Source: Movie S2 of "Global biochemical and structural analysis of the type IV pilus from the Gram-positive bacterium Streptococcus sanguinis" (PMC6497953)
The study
The authors analyse the composition and structure of type IV pili, thin surface filaments, in S. sanguinis strain 2908. Its pili contain two major pilins, PilE1 and PilE2. Earlier work showed that a mutant lacking either one still makes filaments from the other.

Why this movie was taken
It is part of a microscopic motility assay comparing the two single deletion mutants. It shows a small chain of cells attached to a coverslip, probably ΔpilE2 (pili made of PilE1 only). Movie S1 is the matching ΔpilE1 film; the frames carry no strain label, and the choice rests on the file number. Bacteria were grown for 2 h in liquid medium in a glass-bottom chamber at 37 °C with 5% CO2 and filmed under the same conditions. Single greyscale panel, no fluorescent marker. The printed clock runs from 00:00 to 00:30 (30 s) over 309 frames, about 0.1 s apart if evenly spaced. Scale bar 5 µm.

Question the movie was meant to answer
What does a chain of cells lacking one of the two major pilins do on a surface over 30 s?

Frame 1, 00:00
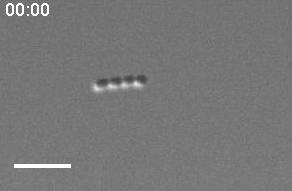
Streptococcus sanguinis divides in successive parallel planes and its daughters stay joined by wall, so it lives as chains; here four cocci, each a little over 1 µm long, form a nearly straight row just under 5 µm long, with shallow constrictions marking the junctions between cells. The chain has no flagella. Its engine is the type IV pilus, a filament only nanometres wide and so invisible here, since contrast comes only from the cell bodies' optical gradients.

In type IV pilus systems generally, an ATPase-driven machine in the membrane polymerises pilins into a filament that crosses the wall and sticks to a surface; the retraction motor PilT then depolymerises it, returning pilins to the membrane and hauling the cell toward the anchor point. Because the cells are linked, pulling by any one of them must drag or turn the whole chain.

This strain lacks one major pilin, probably PilE2, leaving filaments of PilE1 alone. Earlier work showed that such filaments assemble; the test is whether they can also grip, retract and move the chain.

At time zero the chain is intact, isolated from any neighbour and lying along the coverslip. A single frame cannot show whether its pili are attached or under tension, so this position is the reference for any displacement.

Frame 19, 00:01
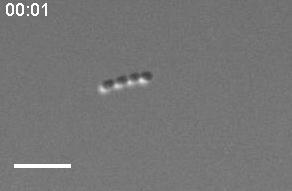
The chain has begun to move as one connected body, turning and advancing at the same time. Over roughly the first second it swings by about 10°. The leading end cell shifts sideways first, within about 0.4 s, and the trailing cell then swings the opposite way. Meanwhile the chain already slides lengthwise, and it keeps that pace after the turn ends and about a quarter of it is undone. By now its middle has travelled about 0.55 µm. The four cells keep their spacing, so the walls joining them carry the load.

A pilus retracting somewhat off the chain's axis would probably both drag it along and twist it, so pilins lost from one or a few PilE1 filaments could explain this sequence. The mean speed, roughly 0.3 µm/s, is below the 1-1.6 µm/s of PilT-driven crawling in Neisseria (PMC4449605), as expected if pulls are brief or opposed.

A loosely held chain this small could also diffuse or drift this far, although the steady lengthwise gain suggests otherwise. Sustained, directed travel or abrupt changes of course would favour pili.

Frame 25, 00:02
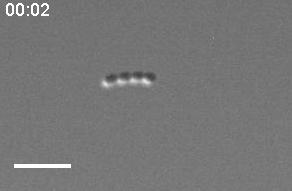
The chain reverses its first swing as it advances, and it now looks bowed rather than nearly straight. The row turns back by about 9° in 0.6 s, undoing the rest of the earlier tilt and slightly more. The trailing end cell sweeps sideways by roughly 0.4 µm, while the leading end cell moves mostly forward and about 0.1 µm the opposite way. The middle of the chain moves about 0.3 µm, roughly 0.5 µm/s, faster than its earlier mean. The motion builds steadily, without a jerk, and the cells stay joined.

Retraction of an anchored PilE1 filament could produce this if it pulls forward and off-axis, probably near the leading cells, leaving the rear cells to swing around. The deeper bow, about 12° from end to end, could mean that unequal forces are flexing the septal junctions, but a chain already curved could look the same after rolling about its long axis.

The smooth course suits continuous pulling, but Brownian motion of a loosely held chain remains possible over so short a time.

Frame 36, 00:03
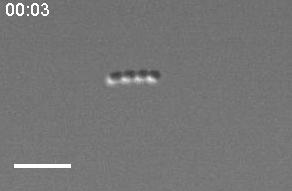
The chain keeps advancing lengthwise in the same direction, now with little net turning. It covers about 0.4 µm in roughly a second, half of it in the first 0.4 s, with a pause of some 0.2 s before it moves on. The leading end cell first shifts sideways by about 0.15 µm within some 0.2 s. The trailing cell follows by a similar amount over the next few tenths of a second, so a tilt of about 3° appears and is then largely undone. The bow also eases, mostly at the leading end, which shows that it was not a fixed feature of the chain's outline. Slight flexing at the septa or rolling could explain this.

The front moving first and the rear following is what one would expect if a retracting PilE1 filament pulls near the leading cell, with the joining walls transmitting the load. Continued travel the same way modestly strengthens the case for pili, but without a neighbouring particle for comparison, slow fluid drift remains possible.

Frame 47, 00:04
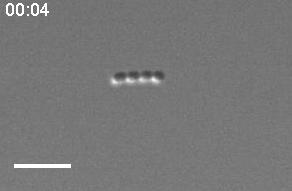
The chain keeps gliding lengthwise in the same direction, at much the same pace. It advances about 0.35 µm in roughly a second, in small gains with little or no movement between some of them and no clear backward step. Meanwhile it rocks by a few degrees and then mostly returns, so there is no net turn. The trailing end cell makes most of that sideways movement, about 0.15–0.2 µm, while the leading cell strays less than 0.1 µm from its track.

A steadier front with a looser tail is what one or more PilE1 filaments under tension near the leading cell would probably produce, the rear cells being towed through the septa while thermal motion jostles them. Several seconds of advance without reversal fit free diffusion less well, because a loosely held chain should step backward about as often as forward. Slow fluid drift would also keep a heading and remains possible. The speed is still well below typical PilT retraction, so any pulling is probably slowed by surface adhesion or opposing pili.

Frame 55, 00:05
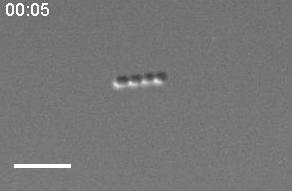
The chain is still creeping forward, a little more slowly than before, about 0.2 µm in 0.8 s, while its rear swings round. The trailing cell moves sideways by about 0.3 µm, mostly within some 0.3 s, while the leading cell shifts only about 0.1 µm to the same side. This turns the row by 3-4°. Unlike the rocking just before, the tilt holds as the chain advances, and the slight bow disappears, leaving the four cells in line.

A free chain would usually rotate about its middle, so a swing with the front nearly still suggests that the leading cell is held there, probably by PilE1 filaments or nonspecific wall adhesion. Loss of a grip at the rear, or a brief sideways pull there, could then let the tail swing and the bent septa straighten.

Uniform fluid drift alone does not explain this turn, though flow or Brownian motion acting on a front-tethered chain could.

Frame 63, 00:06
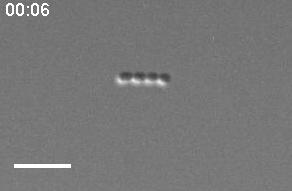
The chain speeds up slightly, advancing about 0.3 µm in 0.8 s, while turning 7-8°, mostly within about 0.4 s. The trailing cell starts to shift sideways first, and for a moment the leading cell goes slightly the same way. The leading cell then swings back the opposite way by nearly 0.2 µm, while the trailing cell brings its total to about 0.3 µm. The turn now centres nearer the chain's middle, so whatever restrained the leading cell sideways was transient or loose rather than a fixed tether.

The leading cell tilts out of line with the other three during the fast part of the turn, by perhaps 7°, and most of that bend is gone again by the end. A newly engaged or redirected PilE1 filament pulling that cell forward and to one side would probably do this, as would release of an opposing grip. Rolling of an already bent chain could look similar.

Counter-moving ends rule out simple uniform drift for the turn, though drift plus Brownian rotation remains possible. The continued advance through a change of heading modestly favours pili.

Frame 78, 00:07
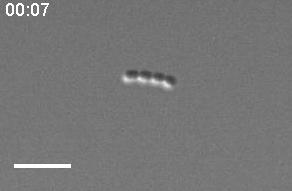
The chain keeps advancing but unevenly: it creeps, almost stalls, then surges. It covers about 0.5 µm in 1.5 s, with some 0.3 µm of that in the last half second. This burst averages about 0.6 µm/s, twice the chain's usual pace and, at its briefest peak, close to the 1 µm/s reported for gonococcal crawling (PMC4449605).

The chain first turns by about 3° and almost straightens. During the slow phase the leading cell then bends out of line again, by about 10°, while the other three stay nearly aligned. In the surge the chain turns a few degrees more toward that cell's side, and the rear cells begin to follow.

This order suggests that tension on a PilE1 filament at the leading cell flexed its septum before a rear grip or surface adhesion gave way, letting the chain follow. Rolling of a bent chain could still mimic the bend. The burst stands well above the chain's usual step-to-step jitter, so simple thermal jostling explains it less well, and the unsteady pace argues against steady fluid drift alone.

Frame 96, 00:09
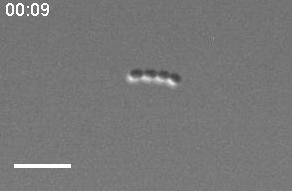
The chain keeps creeping the same way, covering about 0.4 µm in 1.8 s, but it stalls partway and bends. All four cells advance together, since the septa keep their spacing: nearly 0.3 µm in the first second, almost nothing in the next half second, then a short step of under 0.1 µm. The front bend changes little at first. During the stall the three rear cells swing a few degrees while the leading cell stays tilted the other way, so the front junction bends further, to about 14°. In the last few tenths of a second the leading cell moves sideways by about 0.2 µm, back toward line, and the bend begins to ease.

This time the rear turned first and the front followed. A front pilus or wall contact probably held the leading cell, stopping the whole chain, until it slipped or detached. The rear swing meanwhile suggests that forces also act on other cells, so towing from the front alone is too simple. Rolling of a bent chain, or drift against a brief front anchor, could look similar, though roughly 3 µm of largely one-way travel in 9 s makes unaided diffusion less likely.

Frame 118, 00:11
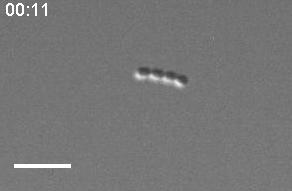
The chain keeps going the same way, about 0.6 µm in some 2 s, at a fairly even pace without a clear pause. It first turns back by about 2° and then swings 7-8° the other way, ending about 6° from where it began. The front bend first relaxes until the row is nearly straight. The leading cell then moves forward and about 0.25 µm sideways, bending its junction again. Later it nearly stops moving sideways, and the trailing cell swings about 0.25 µm the opposite way, bringing the rear cells round toward the front cell's tilt.

This front-then-rear order again fits a PilE1 filament pulling near the leading cell, with the septa passing on the load until the rear is freed or dragged into line; the previous interval's rear-first turn was probably one phase of a shifting balance among several grips.

The chain's middle ends almost straight ahead although its long axis has tilted. Travel is therefore not set by the chain's orientation, but by something outside it, such as distant pilus anchor points or slow drift with Brownian rocking, which this interval cannot separate.

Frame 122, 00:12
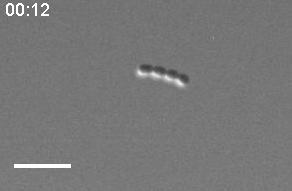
The chain continues the turn of its rear cells while its front hardly shifts sideways. In about 0.4 s, it advances only 0.1–0.15 µm, close to its usual pace, as the trailing cell swings about 0.25 µm farther to the same side as before. The leading cell moves less than 0.1 µm that way, scarcely more than its frame-to-frame jitter, so the row rotates about 3° around a point near its front.

The front junction stays bent by much the same amount, so the chain turns almost as one piece and the septa carry the rotation without obvious extra flexing.

As in the earlier front-centred pivot, this suggests a temporary hold near the leading cell, probably by a PilE1 filament or wall adhesion. The steady swing could come from a sideways pilus pull at the rear, or from release of a rear grip. A turn this small is also within reach of Brownian motion, so it adds little to the case for active retraction.

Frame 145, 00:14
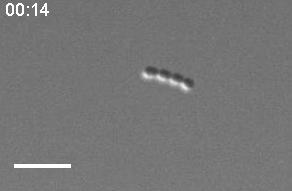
The chain creeps, then advances, and is then pulled or knocked sideways at the front. In the first 0.8 s it gains only about 0.1 µm, roughly half its usual pace. It then covers a little over 0.4 µm in the next 1.2 s. Meanwhile the trailing end rocks to and fro by about 0.2 µm, which thermal jostling could explain. Late in the advance the leading cell tilts farther out of line, deepening the front bend from about 7° to nearly 20°, the sharpest flexing so far.

In the last few tenths of a second the advance stops. The leading cell shifts about 0.2 µm sideways, toward the side it was bent to, while the trailing cell barely moves. The row turns 4-5° about its rear, and the bend halves as the middle cells follow.

Earlier pivots lay near the front, so the restraining contact has probably moved to the rear. A PilE1 filament retracting off-axis near the leading cell could flex its septum and then swing the chain against that hold. Rolling plus a Brownian kick could look similar, but uniform drift cannot explain the pivot.

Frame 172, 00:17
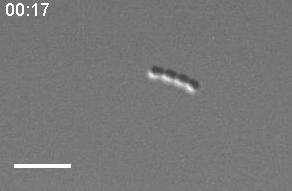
The chain keeps creeping lengthwise the same way, about 0.5 µm in 2.7 s, but it is slowing. It gains about 0.2 µm in the first 0.6 s, pauses for some 0.3 s, then creeps on at only about half its earlier pace, without any clear reversal. The leading cell drifts about 0.1 µm sideways and back. The trailing cell shifts to the opposite side by about 0.1 µm at once, returns, and later moves that way again by about 0.2 µm, so whatever held the rear was loose. The row ends turned by only about 3°. Its front bend first eases by half and then returns.

Fewer PilE1 filaments pulling, or more of them opposing each other, would probably slow the chain like this; stronger wall adhesion would look the same. A freely floating chain this size should jiggle by a few tenths of a micrometre in half a second; these small steps suggest it is restrained at the surface. Added up, it has travelled nearly its own length largely one way, which makes unaided diffusion hard to sustain. Slow drift of a loosely attached chain remains possible.

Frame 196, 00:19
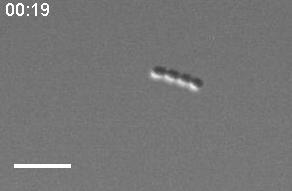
The chain slows further, gaining only a little over 0.2 µm lengthwise in 2.4 s, about a third of its usual pace, and its front relaxes toward the line of the other cells. Progress is slowest at first, then picks up slightly near the end. Between these phases both end cells step sideways together by about 0.1 µm within some 0.4 s, a shift that could also be slight stage motion. By the end, the leading cell lies about 0.2 µm to the side, undoing part of its earlier deflection, while the trailing cell has little net sideways movement. The row has turned back by 2-3°.

Loss of an off-axis PilE1 grip at the leading cell, or a new pull from the other side, would probably let the flexed septum straighten. With fewer filaments pulling, or more opposing each other, the chain would also slow. Rolling could mimic the straightening, so this interval is weak evidence for active retraction, although the heading is unchanged.

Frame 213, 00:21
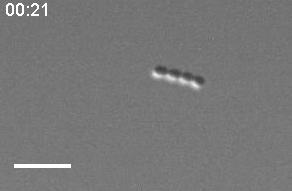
The chain nearly stalls. It gains only about 0.1 µm in 1.7 s, its slowest stretch so far, almost all of it in the first 0.8 s. Even so, it keeps turning back, by about 3°, of which a degree is then lost. The leading cell shifts slowly sideways while the trailing cell moves less than 0.1 µm the opposite way. Halfway through, the front junction bends again by several degrees while the rear cells stay nearly in line. In the last few tenths of a second both ends step about 0.1 µm to the same side (which could be slight stage motion), and the front bend eases.

A stall with continued turning and bending is what opposing PilE1 filaments or adhesion along the chain would probably produce, with forces nearly balanced lengthwise but not sideways. A gap between retractions, with thermal rocking of a held chain, would look similar. Fluid drift at constant speed cannot explain the stall without a surface grip, so contact with the glass still matters.

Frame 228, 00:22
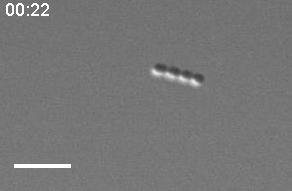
The chain stops and then slips backward, its first clear reversal. For the first second it gains nothing lengthwise, while the trailing end cell shifts about 0.1 µm sideways and the leading one stays put, tilting the row by about 2°. Over the last half second the whole chain moves back along its axis by about 0.1 µm. The leading cell swings sideways by nearly 0.2 µm to catch up, more than the trailing cell does, so the tilt is undone and the cells lie almost straight.

A backward slip after a stall is what one would expect if a forward PilE1 grip let go and a rearward pull, or elastic recoil of stretched filaments and wall contacts, took over. The chain also yields one end at a time, so the grip is loose enough to slide, not a rigid glue. A displacement this small is within reach of thermal motion. Slight stage motion could explain the shared part of the late step, but not the unequal sideways movement of the two ends. A reversal does not fit drift at a constant heading, but one this small adds little evidence for retraction.

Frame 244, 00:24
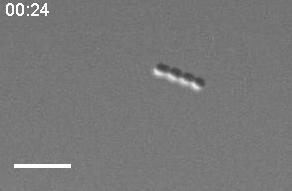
The near balance of the last few seconds gives way to a swing of the leading end. The chain first tilts back by about 2° and creeps forward by nearly 0.2 µm in the first second or so, making up what it had just lost. In roughly the last 0.8 s the leading end cell sweeps sideways by about 0.4 µm. The trailing end cell shifts sideways by less than 0.1 µm, so the row turns by 7-8° and finishes nearly 6° from where it began. The two middle cells follow in proportion to their distance from the still end, so the septa carry the turn almost as if the chain were rigid.

The rear is therefore probably gripped, by PilE1 filaments or wall adhesion, while the front is pulled by an off-axis retracting filament or freed when an opposing grip lets go. The held end argues against uniform drift or stage motion, but not against thermal rotation of an end-tethered chain, which could reach this angle. With little lengthwise gain, this is weak evidence for renewed directed travel.

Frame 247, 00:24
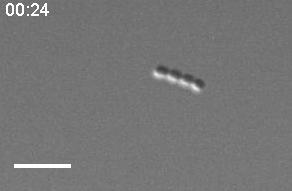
The chain now slips sideways almost as a unit, so the hold that kept its rear nearly still during the last swing has loosened or slid. In roughly 0.3 s both end cells shift to the same side, the trailing one by nearly 0.2 µm and the leading one by a little over 0.1 µm. The row tilts by only about 1° and gains no clear length of travel. The ends run slightly ahead of the middle cells, so a row that was almost straight takes on a bow of several degrees, most of it at the front junction.

PilE1 filaments pulling to one side from more than one cell, especially the end cells, could probably move and flex the chain like this. A brief release of surface adhesion that lets thermal motion or slow flow carry it sideways could look similar, as could rolling of a slightly bent chain for the bow. Slight stage motion could account for the shared part of the shift but not the flexing, so this short step adds little evidence for retraction.

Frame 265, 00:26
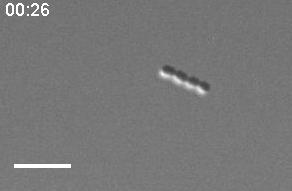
The chain has resumed lengthwise travel after several seconds of near balance, gaining about 0.5 µm in roughly 1.8 s, back at its usual mean pace. The advance comes unevenly: about 0.2 µm in the first 0.3 s or so, as the end cell facing the travel tilts farther out of line, then progressively less. As the advance slows, the rear end swings sideways by about 0.3 µm while the front shifts sideways by only about 0.1 µm. The row therefore turns 4–5° and ends almost straight, its rear cells now in line with the front cell's tilt.

This repeats the earlier front-then-rear sequence. A PilE1 filament probably took up tension near the front cell, flexing its septum, and the septum then straightened as the rear came round. Stalling and then restarting fits intermittent retraction better than steady drift. Rolling of a bent chain and release of a surface grip under slow flow remain alternatives.

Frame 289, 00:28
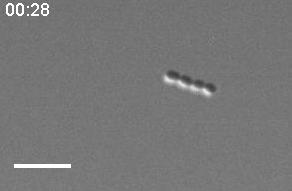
The chain glides lengthwise, then reverses its turn and slows. In the first 1.2 s or so it gains about 0.35 µm, slightly faster than its usual pace, while its trailing end swings sideways and the row tilts by about 5°. The leading cell then jumps about 0.2 µm sideways, mostly within some 0.4 s. The front junction bends the opposite way from before, so the row is slightly bowed to the other side for about half a second. Over the next 0.8 s that cell stays almost still while the trailing cell sweeps sideways by about 0.4 µm and the row straightens. It turns back by roughly 11° in all, still creeping forward at about half its earlier rate.

Loss of one off-axis PilE1 grip and a pull on another anchor at the leading cell would probably flex its septum and redirect it; a hold there could then leave the rear to swing round. This repeats the front-then-rear order, but the final pivot could equally be Brownian rotation about a front contact. Uniform drift cannot explain the reversal or the held front.

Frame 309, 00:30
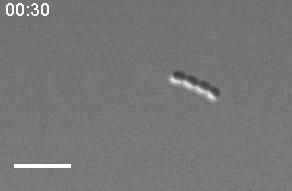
The chain ends the film still motile: after about 0.6 s of near standstill it advances again, covering about 0.5 µm in 2 s. Both ends then shift at least 0.1 µm to the same side, which could be slight stage motion, as the advance pauses briefly. In the last 0.6-0.7 s the trailing end swings back by nearly 0.3 µm while the leading cell barely shifts sideways, turning the row by about 5° and leaving it bowed by roughly 10°. Both junctions bend together. A PilE1 filament taking up tension near the front would probably do this, although rolling could deepen the bow.

Summed over 30 s, the chain has advanced roughly 6.7 µm, more than its own length, mostly one way but with stalls and turns. Its steps jitter far less than a free chain's would, so unaided diffusion explains that poorly. If the strain is ΔpilE2, PilE1 alone probably builds pili that grip and retract; published work reports that this mutant does crawl, faster than wild type (PMC10628169). Slow flow acting on a chain that intermittently catches the glass is not excluded; a neighbouring particle or a retraction-deficient mutant would test that.

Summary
Four cocci joined by wall behave as one flexible unit. In type IV pilus systems generally, filaments polymerise, stick to a surface and are retracted, hauling the cell; here neither pili nor anchors are visible. From 00:00 to about 00:15 the chain crept mostly lengthwise with the same end in front, at roughly 0.3 µm/s with slower spells and brief bursts (0.6 µm/s for half a second near 00:07). Its rear swung about a nearly still front near 00:05 and 00:12, and its front about the rear near 00:14. Advance fell to about 0.1 µm/s after 00:15 and nearly ceased around 00:20–00:24, with a backward slip of about 0.1 µm at 00:22, while the chain still slipped and swung sideways. Travel resumed just before 00:25, paused again near 00:29, and continued to 00:30. The chain finished about 6.6 µm from its start, its axis turned by about 30°, still four cells long. Intermittent PilE1 pulls shared among cells and opposed by surface grips probably explain this.

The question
The chain moves: over 30 s it travels more than its own length, mostly one way, with stalls, bends and pivots. The frames at 00:00, 00:05, 00:12, 00:22 and 00:30 show this clearly. They answer only partly whether single-pilin pili drive it. Sustained travel, with step-to-step jitter roughly a tenth of that expected for a free chain, makes unaided diffusion unlikely. Shifting pivots, the lull before 00:24 and the later course change argue against steady drift of an unattached chain. Flow acting on a chain that intermittently catches the glass remains possible. Published work supports pili: deleting pilT leaves filaments but no twitching in this strain (PMC5389465), and both single-pilin mutants twitch, ΔpilE1 slower and ΔpilE2 faster than wild type (PMC10628169).

The strain identity is inferred, and it deserves checking. The chain in the companion film moves more than twice as fast (about 0.65 µm/s) and about 14 µm, while a cell at the edge of that field stays near its place. If the file numbers are right, these two chains rank opposite to the published order. Chains of one strain do vary in speed (PMC11121087), so one chain per strain cannot settle this or show whether motility is normal.

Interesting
The same end leads throughout, although heading follows the axis only loosely. Active pili may be concentrated or better anchored near that end, or flow may set the direction. Confidence in the pattern is high, in the cause low. Labelled pili and tracer beads would separate these.

For the first 20 s the front pair of cells tends to turn about 0.4–0.6 s before the rear pair (clear near 00:07 and 00:11), though at 00:09 the rear turned first; in the last 10 s, apart from single episodes such as 00:26, no such lead holds overall. Septa may flex under pilus load and steer the chain, with the leading pull fading or shifting later. Confidence is moderate to low, because the correlation is weak and rolling could mimic bending. Three-dimensional imaging, chains of different lengths and a pilT mutant would test it.

Lengthwise travel nearly stops around 00:20–00:24 and briefly reverses while sideways movement continues. Opposing pili may reach a tug-of-war, or anchors may run out before new filaments grip. Confidence is low from one pause. Pause statistics across many chains, compared with wild type and combined with micropillar force measurements, could distinguish these.

